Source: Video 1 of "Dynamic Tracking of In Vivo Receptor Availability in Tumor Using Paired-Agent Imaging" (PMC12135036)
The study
The authors co-inject an EGFR-targeted fluorescent agent (ABY-029) and an untargeted one (IRDye 700DX) into anaesthetised nude mice bearing human FaDu head and neck tumors at the tongue base, and test whether the pair can follow receptor availability in one animal before and after receptor blocking.

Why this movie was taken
It is the example from the test group (0.9 nmol ABY-029, 2.5 nmol IRDye 700DX), given excess unlabeled Z03115, a nonfluorescent EGFR binder, at 300 min. Top, maps: left ABY-029 (800 nm, green-yellow), middle IRDye 700DX (700 nm, red), right BPdeconv, a unitless binding potential calculated from both agents and meant to be proportional to available receptor. White dashed outline: tumor. Below, the matching tumor curves; dashed grey line, blocking injection; solid grey line, apparently the current time. Skin over the tumor was removed. Images every 2 to 6 min for about 360 min; 84 µm resolution; no scale bar.

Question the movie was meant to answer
How do the two fluorescence signals and the binding potential in the tumor behave over time, before and after the blocking agent is given?

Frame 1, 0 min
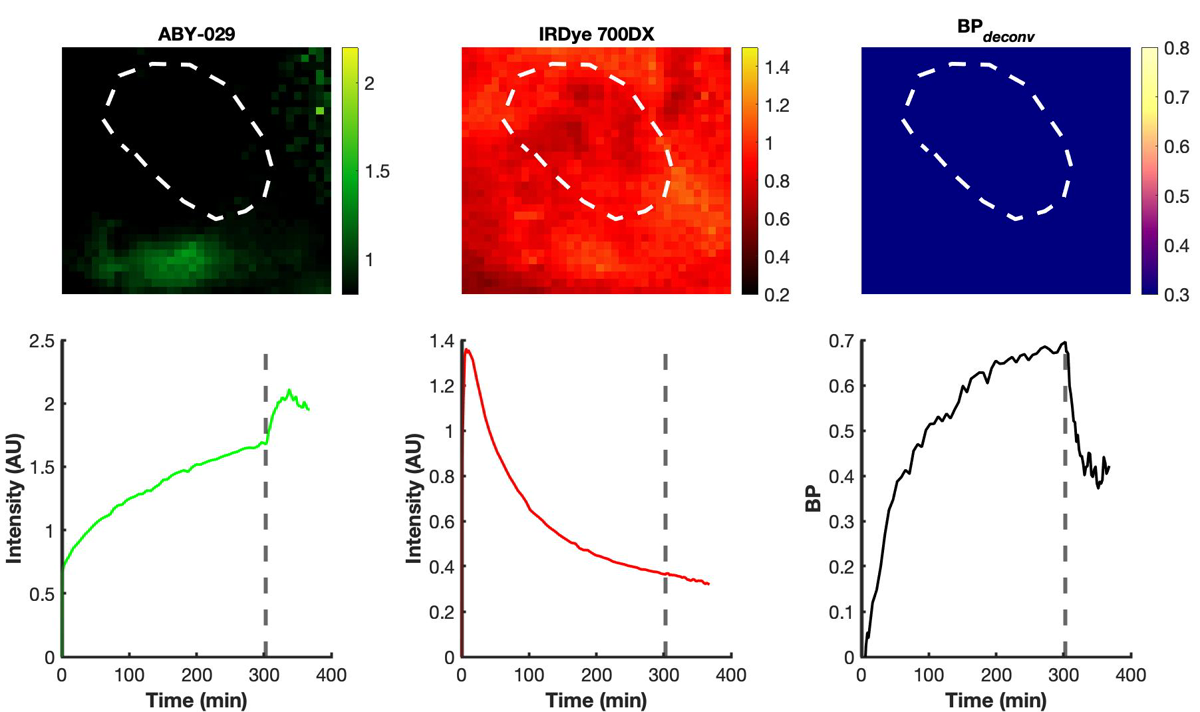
The system is a human FaDu tumor at a mouse's tongue base, whose cells carry EGFR and are fed by leaky host vessels. Both agents are small enough to leave the blood, diffuse through the interstitium and wash back out. ABY-029, an affibody, can also bind EGFR and linger, whereas IRDye 700DX has no target and reports delivery and clearance. Comparing them lets BPdeconv separate binding from perfusion and leakiness. Later, excess unlabeled Z03115 will compete for EGFR, testing whether BPdeconv follows the loss of available receptor.

The tissue is now in early wash-in. IRDye 700DX already fills the tumor and its surroundings at about 0.8 to 1.1, somewhat lower in parts of the tumor, probably from uneven perfusion; its curve, plotted in advance for the whole run, peaks near 1.36 within minutes. ABY-029 in the tumor is still below the map's floor of roughly 0.8, so dark does not mean absent: its curve jumps to about 0.7 at the start. Tissue beyond the tumor margin holds more ABY-029, perhaps from richer blood supply, normal EGFR or background fluorescence. BPdeconv is uniformly at its floor and its curve starts near zero, so the tumor shows no measurable receptor binding yet.

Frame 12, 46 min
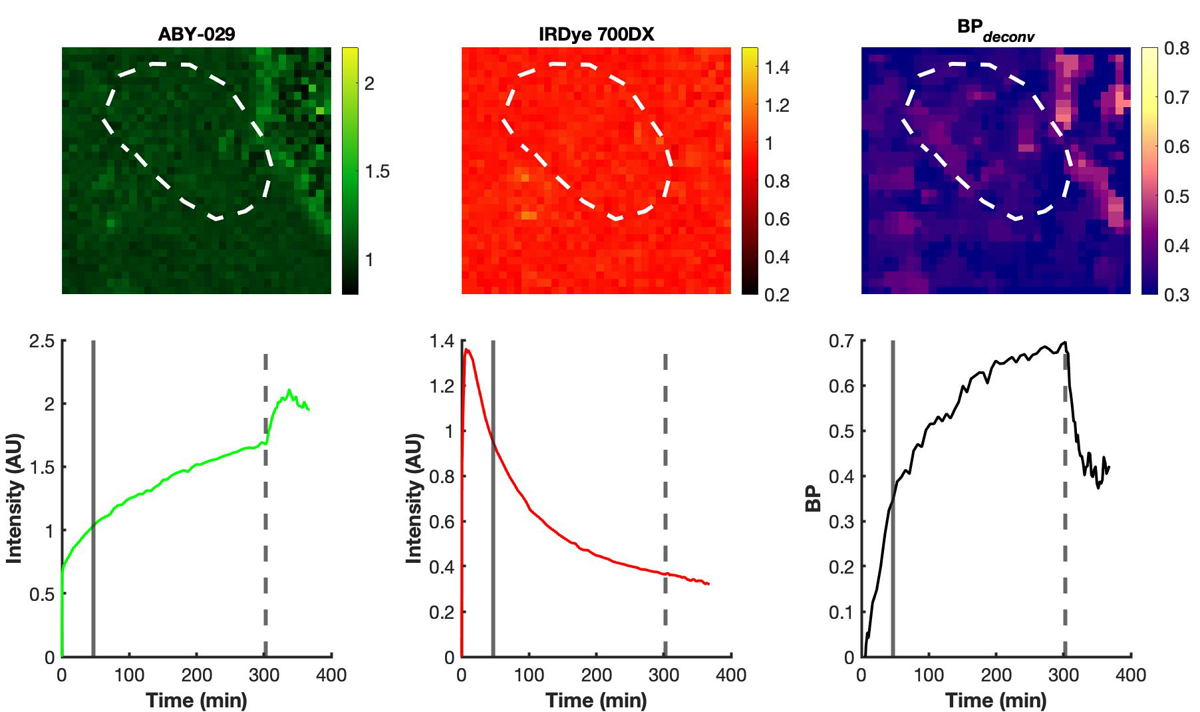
Tumor cells are now probably capturing ABY-029 on EGFR while the unbound agents drain back into the circulation. IRDye 700DX in the tumor peaks within minutes and then falls to about 0.95, whereas ABY-029 climbs from about 0.7 to just above 1. This opposite movement suggests retention rather than delivery alone, though the agents' plasma clearances may also differ. BPdeconv rises steeply to about 0.35. The receptor number need not be increasing: binding and the estimate are both still approaching a steady value.

IRDye 700DX also evens out across the tumor: the center begins lowest and ends level with the rest, consistent with slower-filling regions catching up by diffusion while better-perfused ones clear. The tumor does not yet stand out: surrounding tissue holds similar ABY-029, and BPdeconv is patchy. The higher strip beyond the margin fluctuates abruptly, so it may be motion or poor signal.

The early ABY-029 patch outside the tumor fades within about 10 min, from roughly 1.2 to 1.0, which argues against durable EGFR binding or constant background there. BPdeconv beside it flashes to about 0.5 between roughly 4 and 10 min and then drops to the floor. A passing excess of one agent can therefore briefly look like binding this early.

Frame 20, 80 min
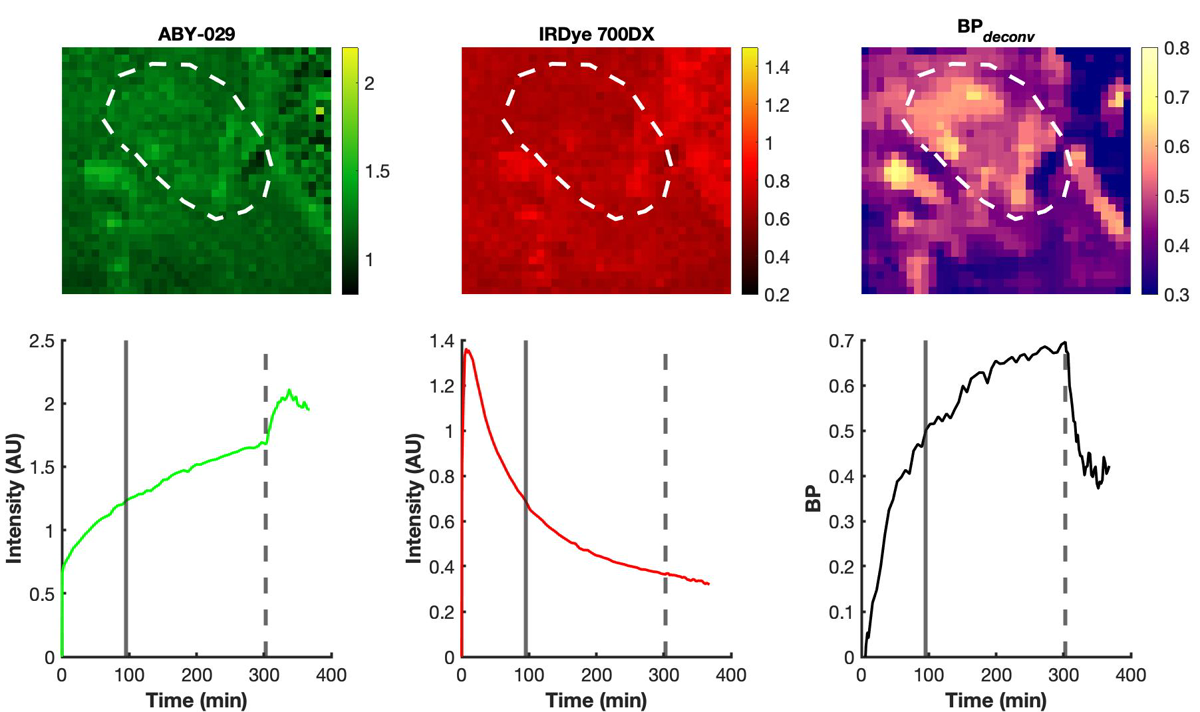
FaDu tumor cells are probably still capturing ABY-029 on EGFR while unbound agent washes out, but net accumulation is slowing. By the movie's own time line, now near 95 min, tumor ABY-029 has risen from about 1.03 to 1.23 and IRDye 700DX has fallen from 0.95 to about 0.68. BPdeconv gains only about 0.15, reaching 0.5, against 0.35 over the previous similar span, consistent with an approach toward binding equilibrium.

The tumor's interior now develops a pattern: BPdeconv builds across much of it, reaching 0.6 to 0.7 in places, but stays low at the margin facing the fluctuating strip, where ABY-029 is also weak. Fewer accessible receptors or poor delivery could explain this, as could motion there, since the strip keeps changing abruptly.

Patches outside the tumor also rise steadily, as high as within it. They hold more ABY-029 than the tumor average, about 1.4 against 1.24, with almost the same IRDye 700DX, so better delivery alone explains them poorly. EGFR binding in normal tissue, nonspecific ABY-029 trapping or tumor beyond the outline remain possible. In excised tissue from this tumor model, normal salivary gland gave a binding potential not significantly different from tumor (PMC9527767). High BPdeconv alone therefore does not yet identify tumor.

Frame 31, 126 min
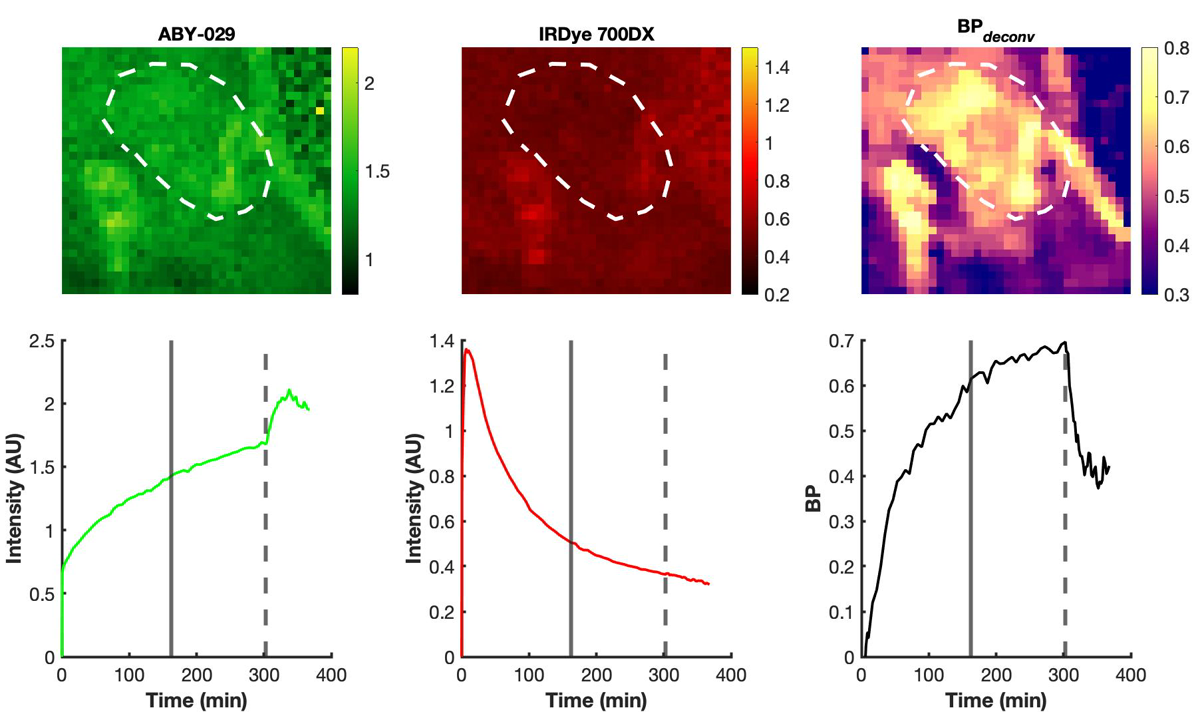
FaDu tumor cells are probably still retaining ABY-029 on EGFR as unbound agent leaves, but the approach to binding equilibrium is slowing further. From about 95 to 162 min on the movie's time line, tumor ABY-029 rises from 1.23 to 1.43, IRDye 700DX falls from 0.68 to 0.50, and BPdeconv gains only about 0.11, reaching 0.61.

The upper tumor gives the cleaner sign of binding: IRDye 700DX there is among the lowest in the field, yet ABY-029 persists and BPdeconv reaches 0.7 to 0.8. The patches outside the tumor differ, because both agents linger there. Slow washout or nonspecific trapping could therefore contribute to their equally high BPdeconv, although EGFR binding is not excluded.

The ABY-029-poor pocket at the margin fills rather abruptly late in the interval while the adjacent strip changes too. That favors tissue movement over permanently missing receptors, although BPdeconv remains low in part of it.

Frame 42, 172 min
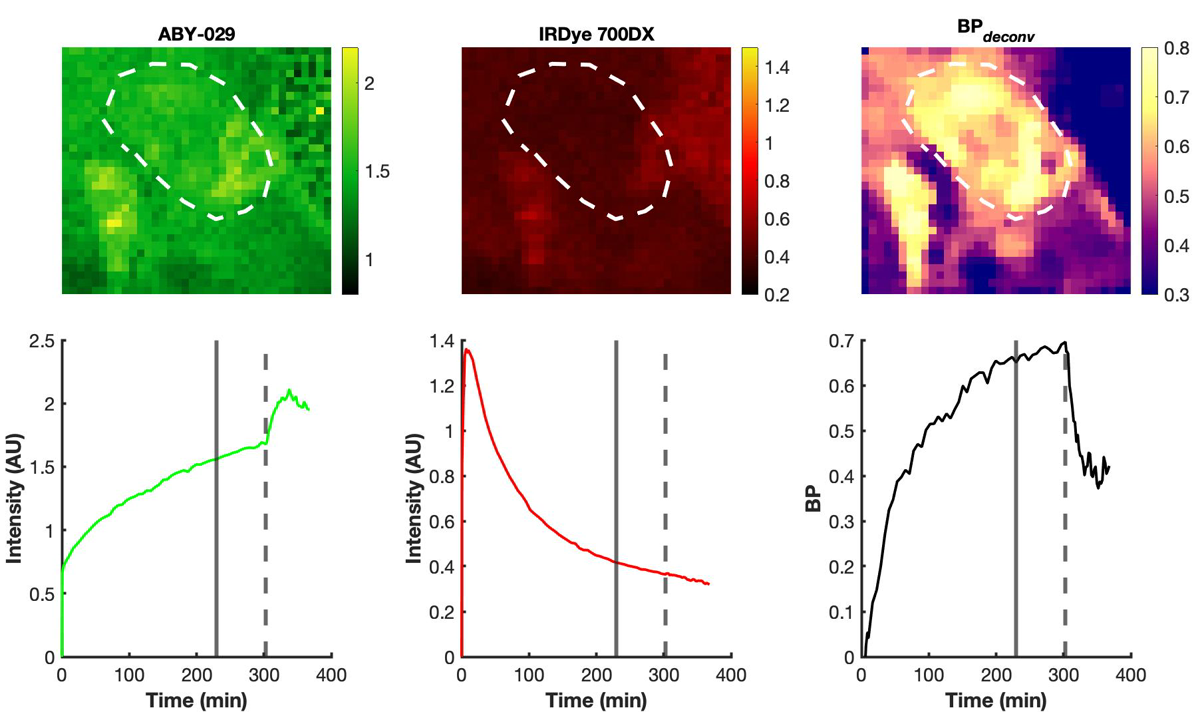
FaDu tumor cells are probably near a steady balance between ABY-029 binding and release. From about 162 to 229 min on the movie's time line, BPdeconv rises only from 0.61 to 0.66, and it is almost flat after 200 min. This gives a usable baseline before blocking. Tumor ABY-029 still climbs, from 1.43 to 1.56, as IRDye 700DX falls from 0.50 to 0.42. Reversible binding alone would eventually decline as free agent clears, so slow dissociation, internalization or slower ABY-029 clearance from plasma may sustain the rise.

High BPdeconv now spans most of the tumor, including its lower part, around a somewhat lower center, suggesting broadly accessible EGFR with local variation. The patch outside remains equally high, so specificity is still unproven.

The brief dip near 187 min probably does not report receptor loss: it coincides with disappearance of the neighboring high strip and reverses quickly. The strip later returns and vanishes again, again favoring motion or unstable signal.

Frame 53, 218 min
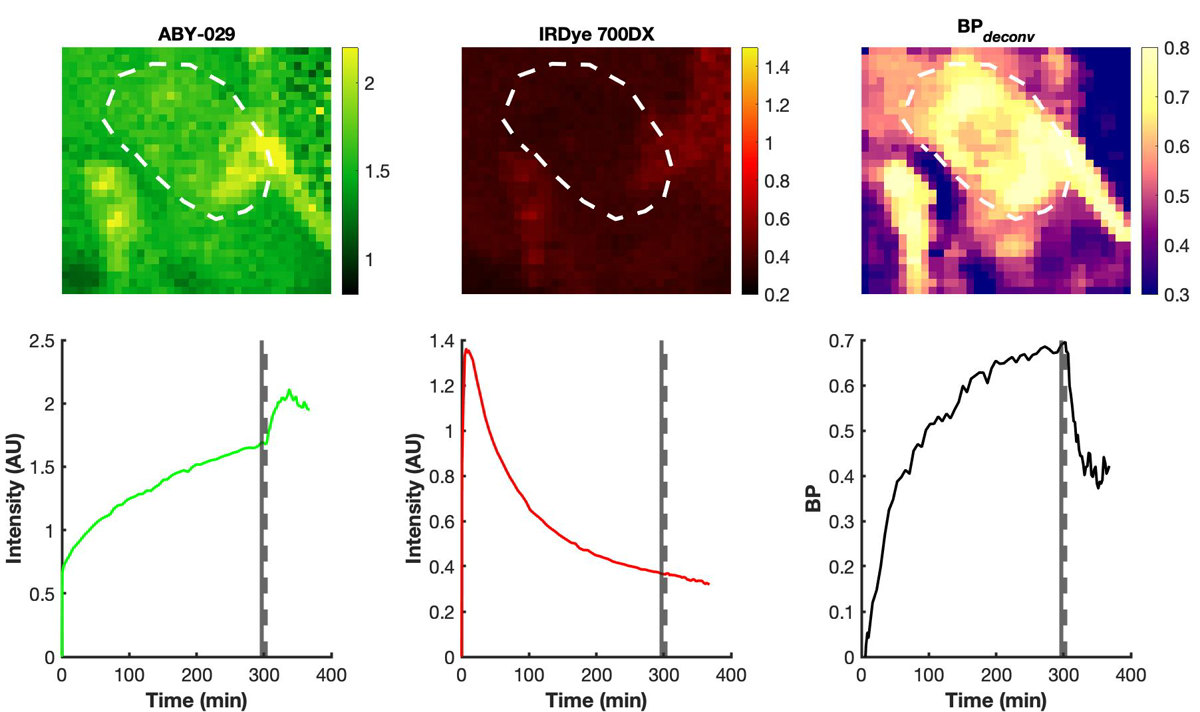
FaDu tumor cells now hold ABY-029 close to binding balance, leaving a stable baseline just before Z03115 is given. From about 229 to 297 min on the movie's time line, BPdeconv gains only about 0.03, reaching 0.69. Tumor ABY-029 still rises from 1.56 to about 1.68 while IRDye 700DX falls from 0.42 to 0.37, so their simple ratio grows by roughly a fifth. BPdeconv barely follows, which suggests the calculation attributes much of this late divergence to different clearance of the two agents rather than to new binding.

High BPdeconv now reaches nearly the whole outline, and the pocket at the margin has largely filled, so accessible EGFR is probably widespread. The center stays slightly lower, perhaps from fewer receptors or poorer access. The neighboring strip vanishes and returns once more, with a matching small dip in the tumor curve near 285 min, again favoring motion.

The outside patch remains equally high. Blocking can now test how much of either signal depends on free EGFR.

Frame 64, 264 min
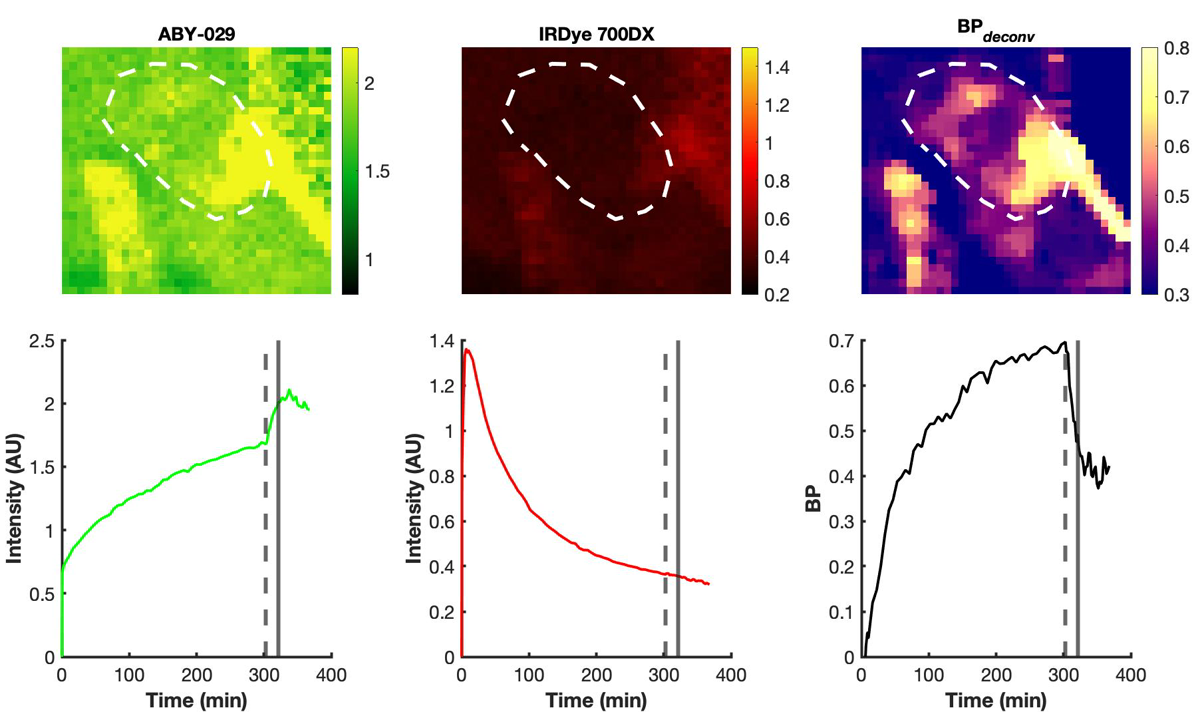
Z03115 is probably now occupying EGFR and excluding or displacing ABY-029. By the movie's time line, now near 320 min, tumor BPdeconv has fallen from 0.69 to about 0.47 within some 20 minutes of injection. Yet tumor ABY-029 rises from about 1.68 to 2.0. It rises at least as much in parts of the surrounding tissue, so ABY-029 displaced from EGFR in normal organs has probably re-entered the blood and reached all tissues. Liver is a likely source: unlabeled Z03115 strongly lowers liver uptake of labeled Z03115 in mice while tumor uptake rises (PMC6424230), and liver can release a related EGFR affibody back into blood (PMC6162391). Tumor IRDye 700DX keeps falling smoothly, arguing against a general surge in perfusion or leakiness. ABY-029 intensity alone would therefore mislead.

BPdeconv falls together and by nearly the same amount, 0.21 to 0.25, in the tumor center, the upper tumor and nearby tissue on that side. Mouse EGFR also binds these affibodies, so blocking of normal tissue fits, but a field-wide change in the calculation could contribute. The outside patch loses less, about 0.14, suggesting only partial EGFR dependence.

The lower margin loses about 0.11, while its outermost wedge beside the strip stays close to the map's ceiling of 0.8. Slower blocker penetration, dense receptors or nonspecific retention could contribute there, but motion or poor signal is also likely, because IRDye 700DX just outside fluctuates abruptly.

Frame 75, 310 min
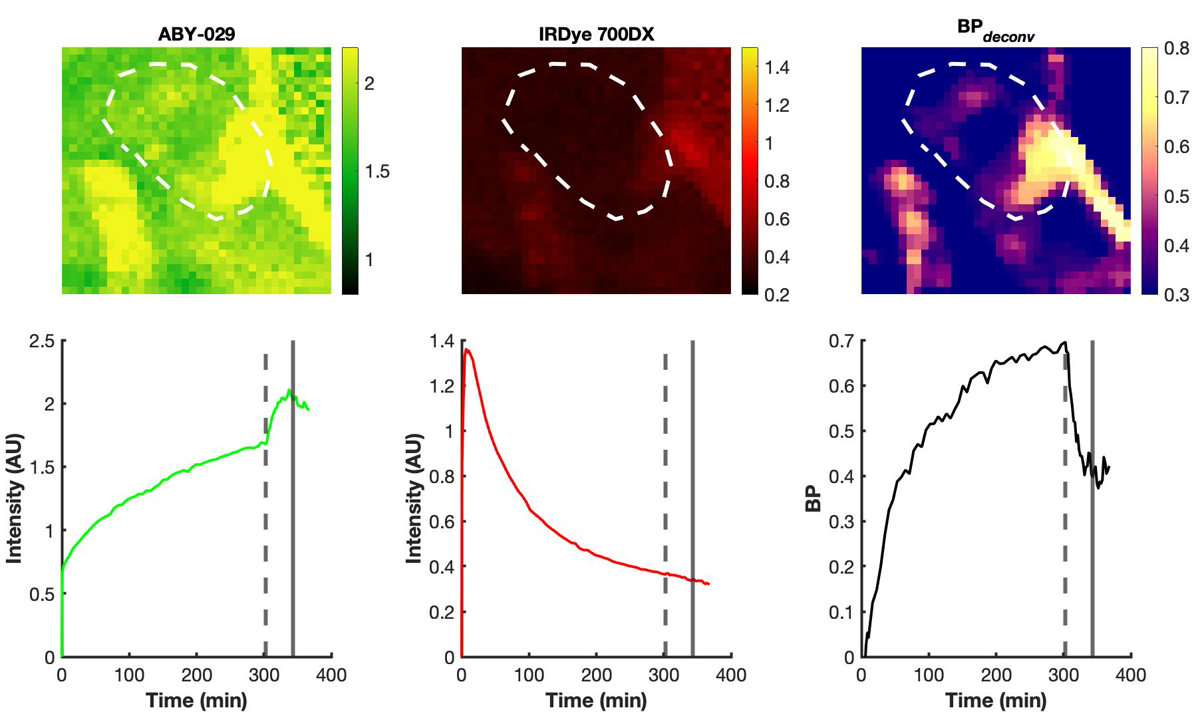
Z03115 has probably occupied most of the EGFR it can reach, so receptor loss is slowing toward a new plateau. On the movie's time line, from about 320 to 342 min, tumor BPdeconv falls from 0.47 to only about 0.40, against 0.22 in the first 20 minutes. ABY-029 crests near 2.1 and has just begun to drop, as if clearance, probably mainly renal, now outpaces release of displaced agent. IRDye 700DX declines smoothly to about 0.34, so delivery still looks undisturbed.

The center sinks to the map's floor of 0.3 and the upper tumor fades to mostly 0.3 to 0.5, consistent with blocking there. The center was already lowest before Z03115, so reaching the floor first need not mean stronger blocking.

The wedge at the lower margin remains at 0.7 to 0.8 and the margin around it near 0.6. BPdeconv dips near 330 min and rebounds by about 336 min in the wedge and strip, but also slightly in the upper tumor, the outside patch and tissue beyond. A fluctuation shared by separate tissues is more likely motion or unstable signal than receptors reopening. The high wedge still lifts the average: without the lower margin, tumor BPdeconv is about 0.35. The outside patch weakens but persists near 0.5, suggesting some receptor-independent retention or incomplete blocking.

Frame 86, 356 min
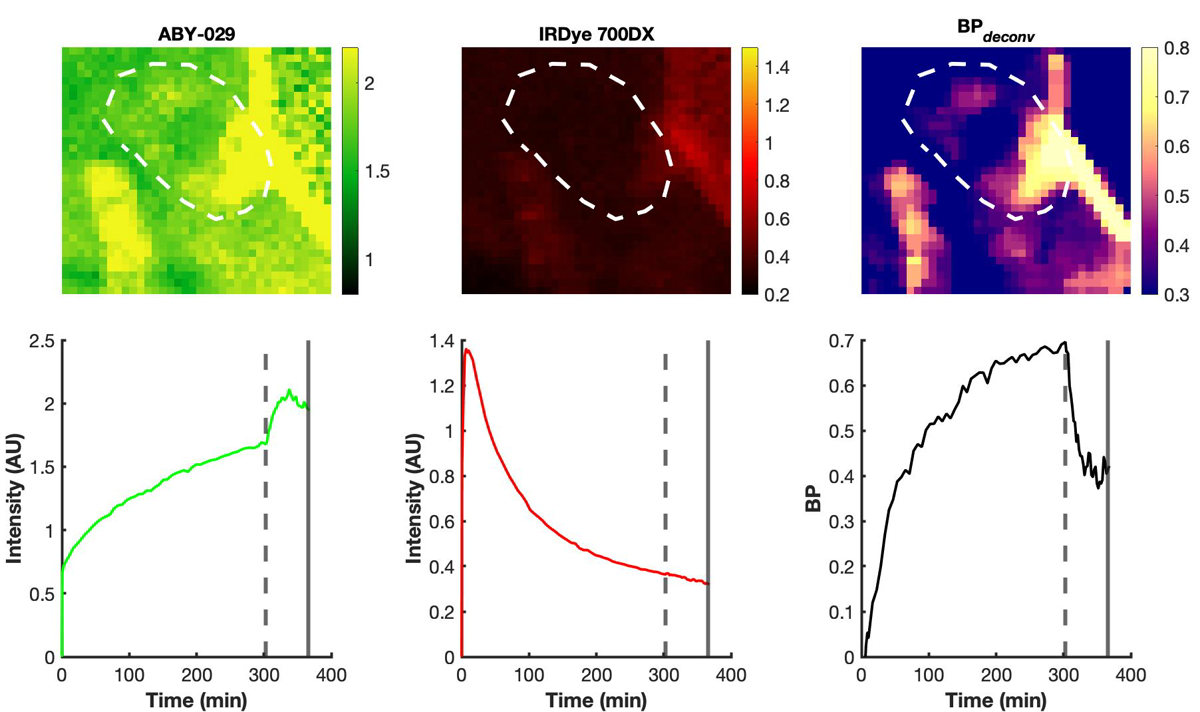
Z03115 now appears to be holding EGFR occupancy in the tumor near a new steady level. On the movie's time line, from about 342 to 366 min, BPdeconv only wavers between roughly 0.37 and 0.44, ending near 0.42, about 40% below its pre-block value. The wavering is shared by the upper tumor, lower margin, outside patch and surrounding tissue, and goes with small changes in ABY-029. It is therefore probably a field-wide measurement fluctuation rather than receptors reopening.

Displaced ABY-029 is probably clearing, and not equally everywhere. Tumor ABY-029 falls from about 2.05 to 1.95, still above its pre-block 1.68. The center drops to about 1.67 and tissue beyond the upper tumor to about 1.60, both close to where they stood before Z03115, whereas the outside patch stays near 2.1. Freely exchanging agent would drain this way; retained agent would not. IRDye 700DX drifts smoothly down to about 0.32, giving no sign of altered delivery. The paired measurement thus reports reduced receptor availability that ABY-029 alone would hide.

The center stays at or below 0.3 and the upper tumor mostly below 0.5. Signal left there could reflect unblocked EGFR, internalized ABY-029 or nonspecific retention. The outside patch persists, so high BPdeconv is still not purely tumor EGFR.

